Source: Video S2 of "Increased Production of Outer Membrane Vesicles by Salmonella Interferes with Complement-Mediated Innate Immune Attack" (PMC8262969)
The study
The authors purify outer membrane vesicles (OMVs, 20 to 200 nm membrane spheres shed by bacteria) from Salmonella Typhimurium SL1344 lacking flagellins. They count and size them by nanoparticle tracking analysis (NTA) and test how outer membrane proteins such as PagC and Rck affect OMV production, serum survival and interaction with complement components, including the inhibitor Factor H.

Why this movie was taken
It is a scatter-NTA recording of purified OMVs, with no bacterial cells intended in the sample. The OMVs come from a quadruple deletion mutant (pagC, rck, ompX, pgtE) carrying a plasmid induced to express PagC. Single greyscale panel; bright signal is light scattered by particles in liquid, not a fluorescent marker. Scatter counts give the total OMV number, against which a separate fluorescence-NTA count of Factor H-labelled OMVs is compared. Companion movies show empty-vector and Rck-expressing samples. The instrument was probably the ZetaView, named for the fluorescence runs. Frame interval, duration and scale are not given; 330 frames, 640 by 480 pixels.

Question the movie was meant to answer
What particles are detected by scattered light in this OMV sample, how many are there, and how do they vary in brightness and movement?

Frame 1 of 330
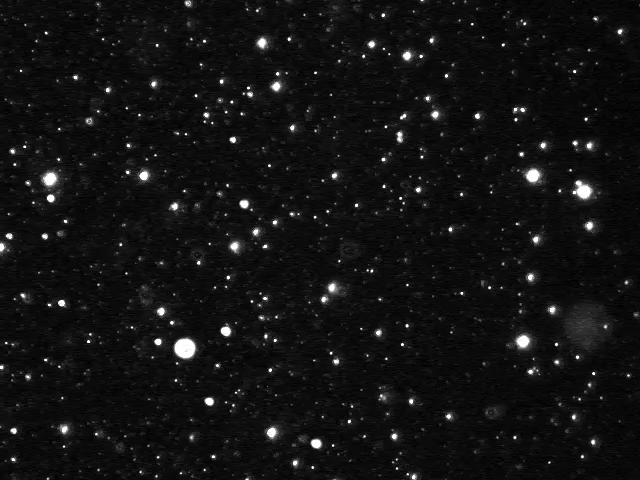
The system is a cell-free suspension of outer membrane vesicles (OMVs). *Salmonella* sheds them when patches of its outer membrane bulge and pinch off, carrying lipopolysaccharide, outer membrane proteins and some periplasmic content. Here the parent strain lacks PagC, Rck, OmpX and PgtE but re-expresses PagC, an eight-stranded β-barrel, from a plasmid, so these vesicles should carry PagC without the other three. In other work, PagC raises OMV output. Free vesicles can also engage complement components away from the cell, and the study asks whether Factor H, a host complement inhibitor, binds them. This scatter recording supplies the total particle count for that comparison; it cannot itself identify PagC or Factor H.

At the start the suspension is crowded and mostly dispersed: hundreds of separate scatterers fill the liquid, most of them faint points, with a few dozen bright ones and one exceptionally bright. Because small particles scatter roughly as the sixth power of diameter, modest size differences could produce this range, and spot width does not measure vesicle size. The brightest are probably large vesicles, clumps or residual debris, while faint rings and the broad haze are probably particles out of focus. Close pairs may be touching or merely overlapping in depth. Brownian motion, from which NTA derives size, needs later frames.

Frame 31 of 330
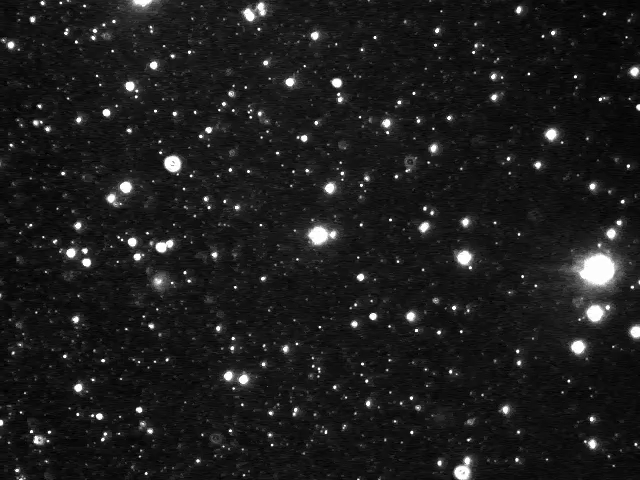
The vesicles stay dispersed and ride the liquid around them, with Brownian jitter on top. Nearly all the trackable bright scatterers, and even the out-of-focus haze, creep the same way at similar speed, so this is residual flow or convection, not motility; OMVs have no motor. Halfway through this stretch, between frames 15 and 16, they all shift in the same direction at once, by about one and a half times the whole preceding creep, with their pattern intact. A flow pulse or a gap in the recording could explain this. Neighbours also rearrange far more across it than between ordinary frames, which favours a gap during which diffusion went on unseen. The faintest points are harder to follow, as expected if small vesicles diffuse faster and wander out of the illuminated layer. One bright scatterer and its dim companion stay together, so they may be attached or merely carried side by side, and I see no clear clumping.

Between frames 30 and 31 the whole arrangement is replaced at once. Particles cannot do this by diffusing, so the instrument has probably moved to a new measuring position. The new volume is similarly crowded but holds one far brighter scatterer, probably an aggregate or debris, whose glare could hide nearby vesicles. Such rare bodies vary from place to place, which is why counts are pooled across positions.

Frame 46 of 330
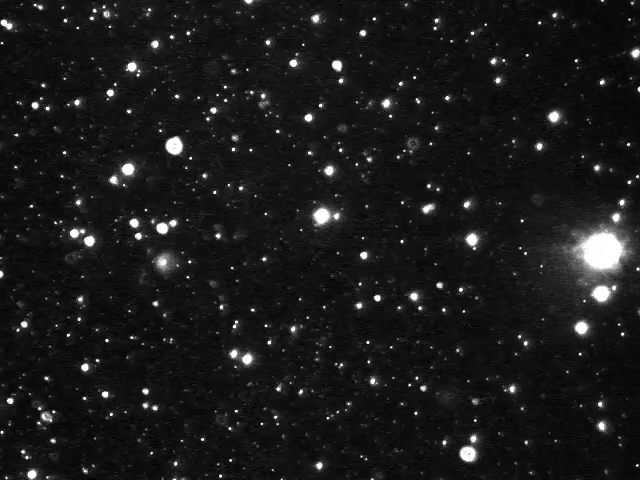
The vesicle suspension stays in the same volume and remains dispersed, carried by weak residual flow. Up to frame 45 the bright scatterers creep together in one direction, then in the single step to frame 46 they move about one and a half times as far again, the same way. Their pattern survives, so unlike the replacement before frame 31 this is not a new sampling position. The jump falls fifteen frames into this block, exactly as the one before frame 16 did in the first, and a scheduled recording gap explains that better than a chance flow pulse. The smaller rearrangements that appear with it also fit a gap, during which diffusion continued unseen.

Over the interval, sideways shifts differ between particles and tend to be larger toward one edge, as uneven flow plus Brownian motion would produce. A faint ring beside a bright scatterer becomes a compact bright spot across the gap, probably because that particle moved into focus; its brightness therefore does not depend on size alone. Several close pairs persist, including a bright scatterer with a dim companion, but neither attachment nor new clumping can be established. The brightest body's glare broadens, further hiding faint vesicles nearby.

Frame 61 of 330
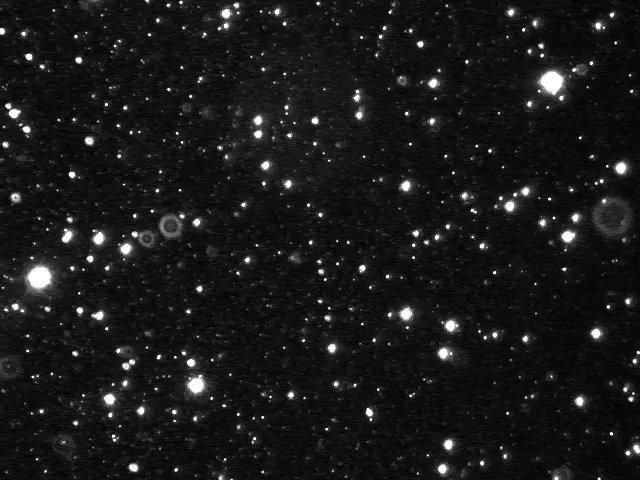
The vesicle suspension stays dispersed through frame 59, and weak flow carries it slowly and almost uniformly in one direction. Drift returns to a creep after the jump before frame 46, which weakens the flow-pulse reading and favours a recording gap. Vesicle spacings change only slightly, the residue expected from Brownian motion. An elongated bright doublet travels as one body throughout, so it may be two joined vesicles, though depth overlap remains possible.

Between frames 60 and 61 every scatterer is replaced at once, so a new volume has probably been sampled. The 30-frame spacing between replacements fits eleven positions in 330 frames, a number used in other ZetaView work [PMC11080698], and puts both earlier jumps halfway through a block.

Vesicles here are again dense and vary widely in brightness. The single glaring body is gone, so faint vesicles are less masked; two smaller bright bodies are probably large vesicles, clumps or debris. Several large rings are probably strong scatterers well out of focus, rather than giant vesicles.

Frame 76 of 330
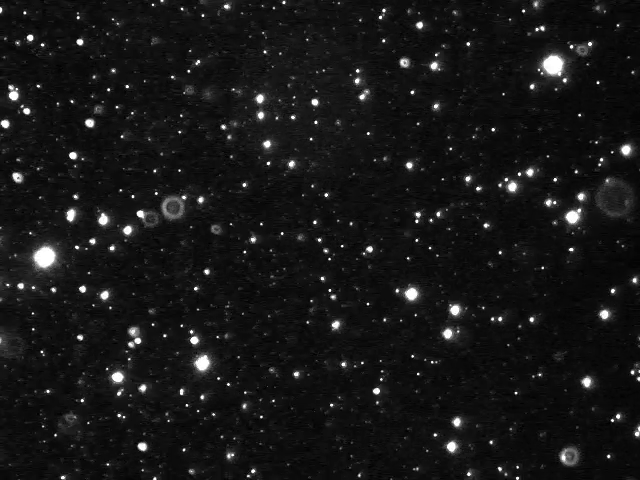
The vesicle suspension is still carried by weak residual flow with Brownian motion on top. It creeps steadily through frame 75, then between 75 and 76 shifts about one and a half times as far as in all the preceding frames of this block, in the same direction and with the pattern preserved. The jump recurs at the same point in the block as those before frames 16 and 46, so a recording gap is now much likelier than a flow pulse. Sideways drift is larger lower in the field, as sheared flow would produce.

Across the gap, vesicles show the diffusion that accumulated unseen. Two vertically aligned bright scatterers move apart, and a small companion no longer touches its bright neighbour, so these were probably chance neighbours. One bright elongated body stays together, consistent with joined vesicles. Several faint rings tighten and brighten, probably as those particles approach focus. Both strongest scatterers persist, and no new clumping is evident.

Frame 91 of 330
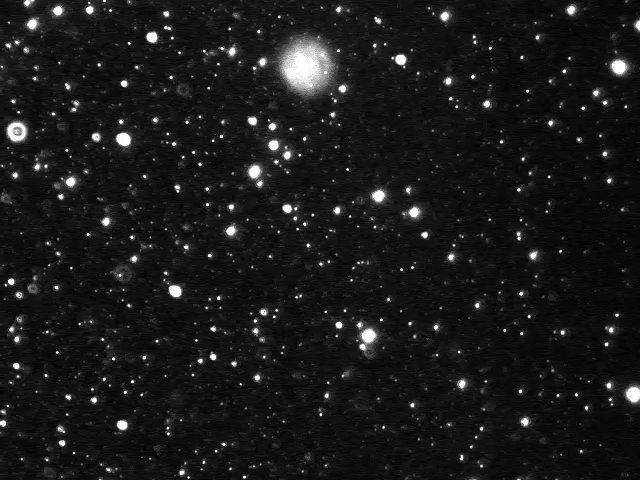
The vesicles continue their slow, nearly uniform drift through frame 89, with no second jump, as residual flow would produce. Sideways motion is again slightly greater lower in the field, which supports sheared flow. Over these few frames Brownian motion barely alters the spacing of the brighter vesicles: the vertically aligned pair keeps almost the same separation. The prominent ring holds its diameter, so that particle is probably changing depth little, as expected if strong scatterers are large and diffuse slowly. No clumping is evident.

Between frames 89 and 91 every scatterer is replaced again, on the schedule expected for stepping through about eleven positions. This volume also holds many dispersed vesicles over a wide brightness range, so both features recur across the sample. Its large, textured disc is probably a very strong scatterer far out of focus, such as an aggregate or residual debris. Scatter alone cannot exclude a leftover bacterium. Its glare could hide nearby vesicles from the count.

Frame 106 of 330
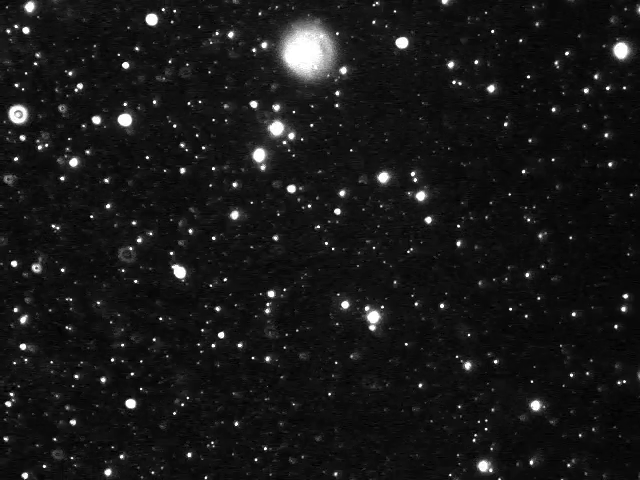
The vesicles are still carried passively by weak sheared flow, with Brownian motion and changes of depth superimposed. They creep together through frame 105, then by 106 shift about one and a half times as far as in that whole creep, pattern intact. This fourth jump at the same point in a block makes a recording gap the best explanation. Sideways drift again grows lower in the field.

The time hidden by the gap exposes independent diffusion. A bright scatterer right of centre fades to a blur, probably leaving focus, while a ring near the left edge tightens to a bright core. Below the brightest lower-central particle, a companion shifts round it, arguing against rigid attachment. Elsewhere a small particle now touches a bright neighbour, but overlap in depth is as likely as binding.

The disc keeps its diameter and simply rides the flow. That does not exclude a leftover bacterium, since cells lacking flagellins could not swim. Faint points thin out mostly during the creep, before the gap, while the background of the whole field dims with them, so falling detectability is likelier than vesicle loss.

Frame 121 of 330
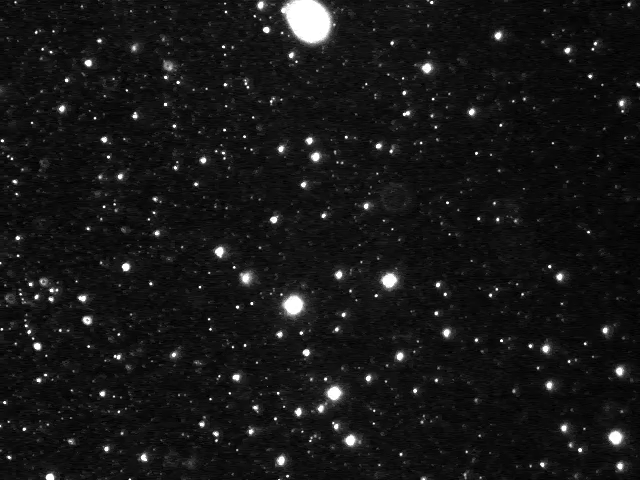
The vesicles drift passively through frame 119, slowly and nearly uniformly, with sideways motion again a little greater lower in the field, as sheared residual flow would produce. Brownian motion hardly changes the spacing of the brighter scatterers in so few frames. The companions beside the bright upper-central particles keep their places, and the small particle touching its bright neighbour stays in contact. That fits joined vesicles, but this stretch is too short to exclude slow diffusion of neighbours overlapping in depth.

Between frames 119 and 121 all scatterers are replaced, the fourth change on the roughly 30-frame schedule, so another volume has probably been sampled. It again holds dispersed vesicles of widely varying brightness. A saturated oval body is probably an aggregate or debris; without a scale, a leftover bacterium remains possible, and saturation could distort its shape. Near the left edge, faint points and small rings crowd together, perhaps a loose cluster or chance neighbours; later motion can test this.

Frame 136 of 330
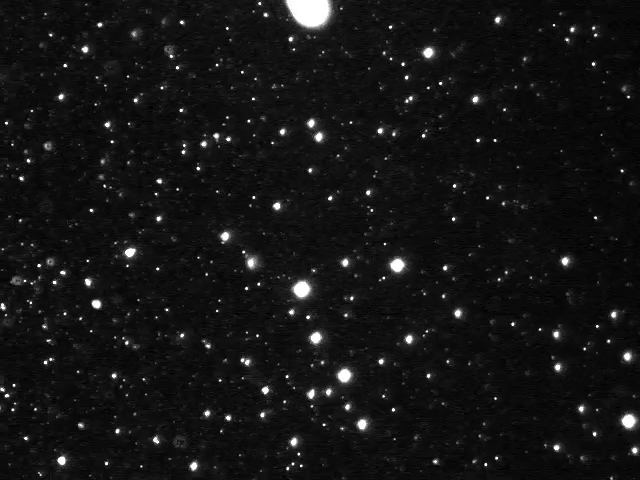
The vesicles are still carried by weak, passive flow, while Brownian motion reshuffles neighbours and their depths. They creep together through frame 135, then by 136 shift nearly twice as far again with the pattern intact, the fifth such mid-block jump, so a recording gap still fits best. The creep here is about a fifth slower than at the second and third positions, and its sideways part is larger; the flow may be settling, or differ from place to place. Sideways drift again grows lower in the field, as sheared flow would produce.

During the creep a small bright ring near the left edge fills in to a compact spot. After the gap, a particle below the brightest central one is much brighter, while near the right edge another bright scatterer fades to a faint blur and a large faint ring is lost. Depth changes probably explain these opposite shifts, since vesicles need not grow or shrink.

The crowd near the left edge loosens and its rings and points rearrange, favouring chance neighbours over a bound cluster. A lower-central spot resolves into two even before the gap. The oval body keeps its tilt and rides the flow toward the field edge, showing no independent motion; its identity remains open.

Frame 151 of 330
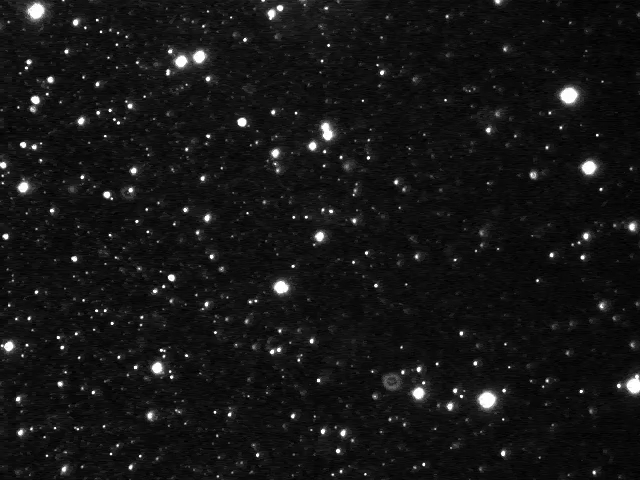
The vesicles drift passively and slowly in one direction through frame 149, with no second jump. Sideways movement is almost absent near the oval body but clear at the opposite edge, again as sheared flow would produce. Brownian motion shows in the small pair below the brightest central particles: one member outruns the shared drift and the other lags, so they were probably chance neighbours. A bright scatterer beside the brightest one gradually dims to a blur, probably as it leaves focus. The oval body only rides the flow, and its identity stays unresolved.

Between frames 149 and 151 every particle is replaced, the fifth scheduled change. The new volume again holds dispersed vesicles of widely varying brightness but no comparable saturated body, so faint vesicles are less masked. A touching bright doublet and a close bright pair could be joined or merely overlapping in depth. Faint points are denser toward the left in both volumes, so uneven illumination or focus is likelier than a vesicle gradient.

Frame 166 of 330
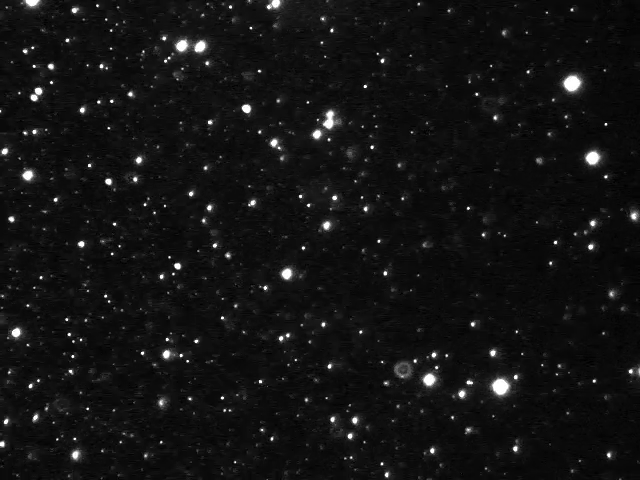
The vesicles are again carried passively by weak sheared flow while diffusion rearranges neighbours. They creep together through frame 165, then by 166 move nearly twice as far again with the pattern intact, the sixth mid-block jump, so a recording gap remains likeliest. The creep is slower than at any earlier position and its sideways part is the strongest yet, about half the main component, so the flow differs between positions or is still changing. Sideways drift again grows lower in the field, and it has carried a glaring body out past the edge.

The gap tests the possible pairs. In the close bright pair, the two members rise by different amounts and stay visibly separate, so they were probably never joined. The touching doublet stays in contact but tilts differently, which suits either a tumbling dimer or two overlapping vesicles. A small companion appears beside the brightest central particle by frame 156 and after the gap is only a faint blur further away, probably a passing vesicle rather than a bound one.

Depth changes continue: a ring sharpens while another scatterer fades to a blur. Faint points again thin mostly before the gap as the whole field dims, which suggests reduced detection rather than vesicle loss.

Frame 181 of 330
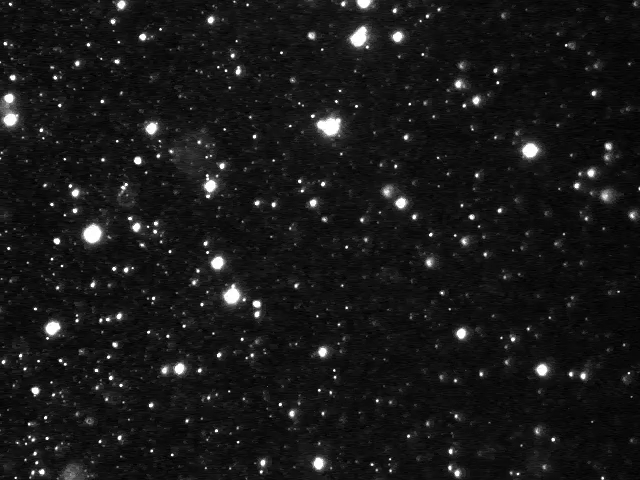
The vesicles creep together through frame 179 in weak sheared flow, with no second jump, and sideways drift is again slightly greater lower in the field. One small point shifts from the rim of a faint ring toward its centre. The two scatterers therefore move independently, probably at different depths, so apparent contact in projection need not mean binding. The close bright pair remains separate. The touching doublet stays in contact, but this stretch is too short to prove attachment. The prominent lower ring keeps its diameter, suggesting little depth change.

Between frames 179 and 181 every particle is replaced, the sixth scheduled change. The new volume holds more strong scatterers, though faint points still dominate. A lobed body and a nearby elongated one are probably clumps or overlapping large vesicles; coherent movement would support attachment. Diffuse patches probably mark strong scatterers far out of focus. Faint points are again denser toward the left, supporting uneven illumination or focus over a real vesicle gradient.

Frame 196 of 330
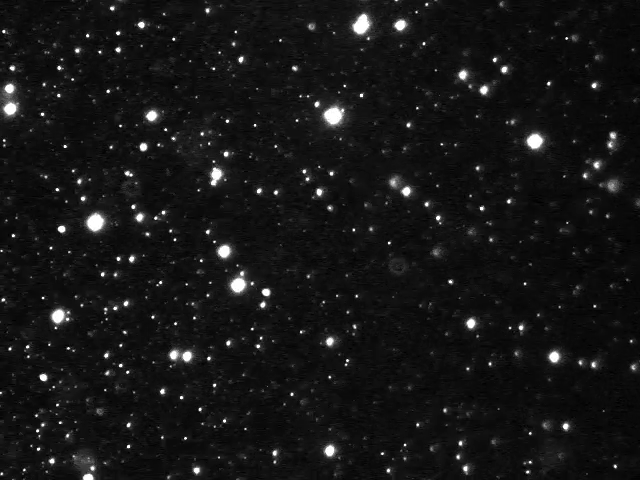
The vesicles are again carried by weak sheared flow, creeping together through frame 195 and then moving nearly twice as far in the step to 196, pattern intact. This seventh mid-block jump fits the recurring gap, with the sideways component again larger lower in the field.

Diffusion during that unseen time tests the candidate clumps. The lobed body stays lobed through frame 195, but afterwards its main scatterer is nearly round and a separate small point lies beside it. That favours smaller vesicles overlapping or only loosely associated with a large one, over the rigid clump I suggested. The elongated body stays together, so joined vesicles remain possible. A small vertical pair to the lower right of a bright central scatterer spreads and tilts, as independent neighbours would.

In the bright lower-left pair, the dimmer member brightens steadily from early in the block until it nearly matches its partner, probably by approaching focus. Elsewhere a blurred scatterer sharpens while others fade, so brightness again reflects depth as well as size. Fewer faint points remain visible than at the block's start, lost mainly before the gap as the background also dims, so reduced detection is likelier than vesicle loss.

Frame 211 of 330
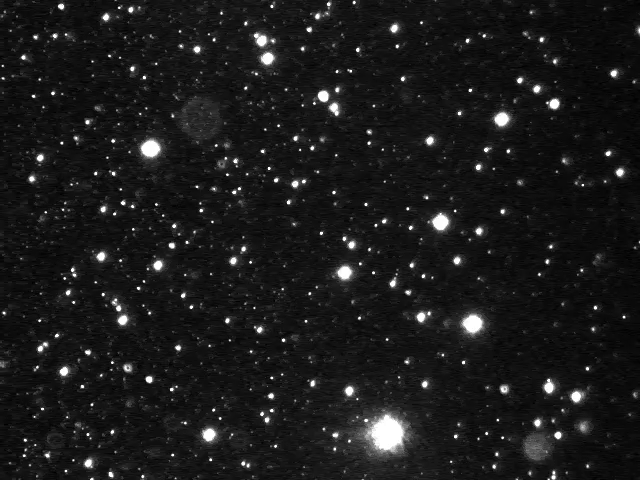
The vesicles ride the same weak sheared flow through frame 209, creeping together with more sideways drift lower in the field and no second jump. Over this short stretch Brownian motion only nudges neighbours. The bright lower-left pair and the vertical pair beside a bright left-central particle keep nearly the same spacing, which cannot separate attachment from slow diffusion. The elongated body at the top still travels as one, with a small lobe on a larger scatterer, so two joined vesicles remain possible. The central ring holds its diameter, suggesting little change in depth.

Between frames 209 and 211 every particle is replaced, the seventh scheduled change. The new volume is again crowded with dispersed vesicles, plus one glaring body, probably an aggregate or debris, whose halo may hide faint vesicles nearby. Two diffuse discs of different size are probably scatterers at different distances from focus. Faint points are again denser toward the left, so uneven illumination or focus remains likelier than a vesicle gradient.

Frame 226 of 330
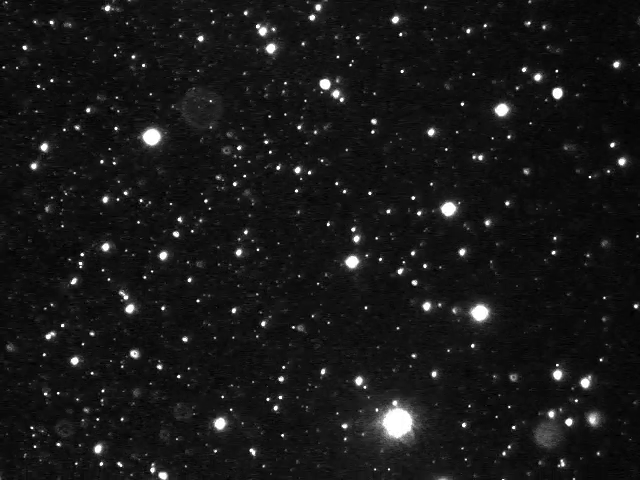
The vesicles again ride weak sheared flow, creeping together through frame 225 and then moving further by 226 with the pattern intact. This eighth mid-block jump fits the recurring recording gap, and sideways drift is once more larger lower in the field.

A small scatterer shows as a bump on the rim of the glaring body, clearest from about frame 216, and is a separate point after the gap. It probably diffused clear of the halo, which supports masking of nearby vesicles and argues against firm attachment. Other neighbours also move independently: a lobed spot in the upper-central pair resolves into two points, and a dim companion to the left of the brightest mid-right particle swings round and away from its own bright neighbour.

Depth changes continue, with a small ring at lower right fading while a blur beside the mid-right particle sharpens. Both diffuse discs roughly keep their diameters. Fewer faint points remain visible than at the start of the block, most of the fall coming before the gap, again more likely from poorer detection than vesicle loss.

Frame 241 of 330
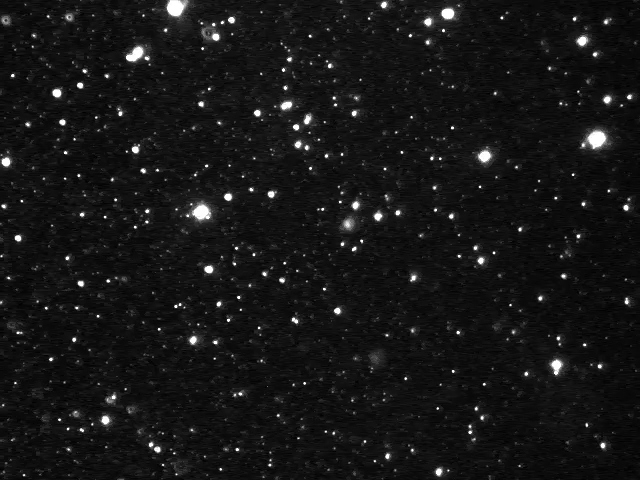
The vesicles keep riding weak sheared flow through frame 239, creeping together with slightly more sideways drift lower in the field and no second jump. Brownian motion scarcely changes the brighter neighbours over so short a stretch. The small scatterer beside the glaring body keeps its separation, and so does the dim companion of the brightest mid-right particle. The earlier moves apart therefore reflect diffusion accumulated during the gap, not a burst of motion. The large diffuse discs hold their diameters, so those particles probably change depth little.

Between frames 239 and 241 every particle is replaced, the eighth scheduled change. This volume again holds mostly dispersed vesicles over a wide brightness range, with no body as glaring as the last, so fewer faint ones should be masked. An elongated upper-left doublet and two bright scatterers with small lobes toward the right edge could be joined vesicles or overlaps in depth. Their relative motion after the next gap will be the test.

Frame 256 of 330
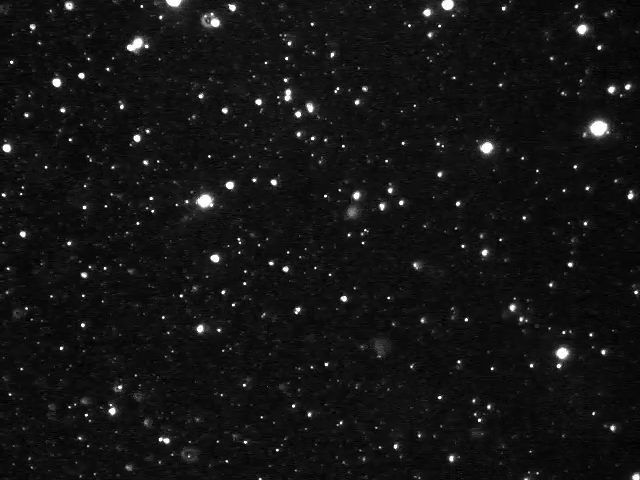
The vesicles again ride weak sheared flow with Brownian motion on top, creeping together through frame 255 and then shifting nearly twice as far by 256, pattern intact. This ninth mid-block jump fits the recording gap, and sideways drift is again larger lower in the field.

The candidate pairs give mixed answers. The lobe beneath the bright lower-right scatterer parts from it during the creep and stays a separate point after the gap, so it was probably a neighbour or only loosely associated. Beside the brightest right-hand body, one small lobe on its lower rim is lost during the creep while another stays close, and the upper-left doublet stays in contact, so joined vesicles remain possible there. An elongated upper-central spot swings from nearly horizontal to vertical while its parts still touch, as a tumbling dimer or two passing vesicles would.

Toward the lower right, a faint blurred patch becomes a bright spot across the gap, probably as that particle enters focus. Fewer faint points remain visible than at the block's start, with most of the fall before the gap, again more likely from poorer detection than from vesicle loss.

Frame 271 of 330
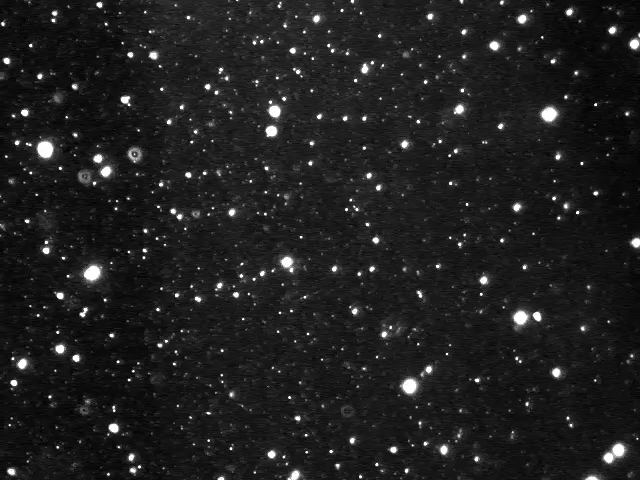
The vesicles creep together through frame 269 in the same weak flow, with a slight sideways component lower in the field and no second jump, while Brownian motion separately shifts individual neighbours. Near the upper left, two bright scatterers gradually draw closer. Below them, a faint companion moves in and swings over the top of its larger neighbour, so vesicles can come to look paired simply by wandering. The point beneath the bright lower-right scatterer stays separate, supporting chance association, while the upper-left doublet remains together. A lower-right scatterer dims, probably as it leaves focus.

Between frames 269 and 271 every particle is replaced, the ninth scheduled change. The new vesicles are again mostly dispersed, with several close bright pairs of unknown attachment. Faint points are now conspicuous across a hazier central region but sparser in the darker left band. Because the earlier left-sided bias has shifted with the background, illumination probably affects which small vesicles are detected, although local differences in concentration remain possible.

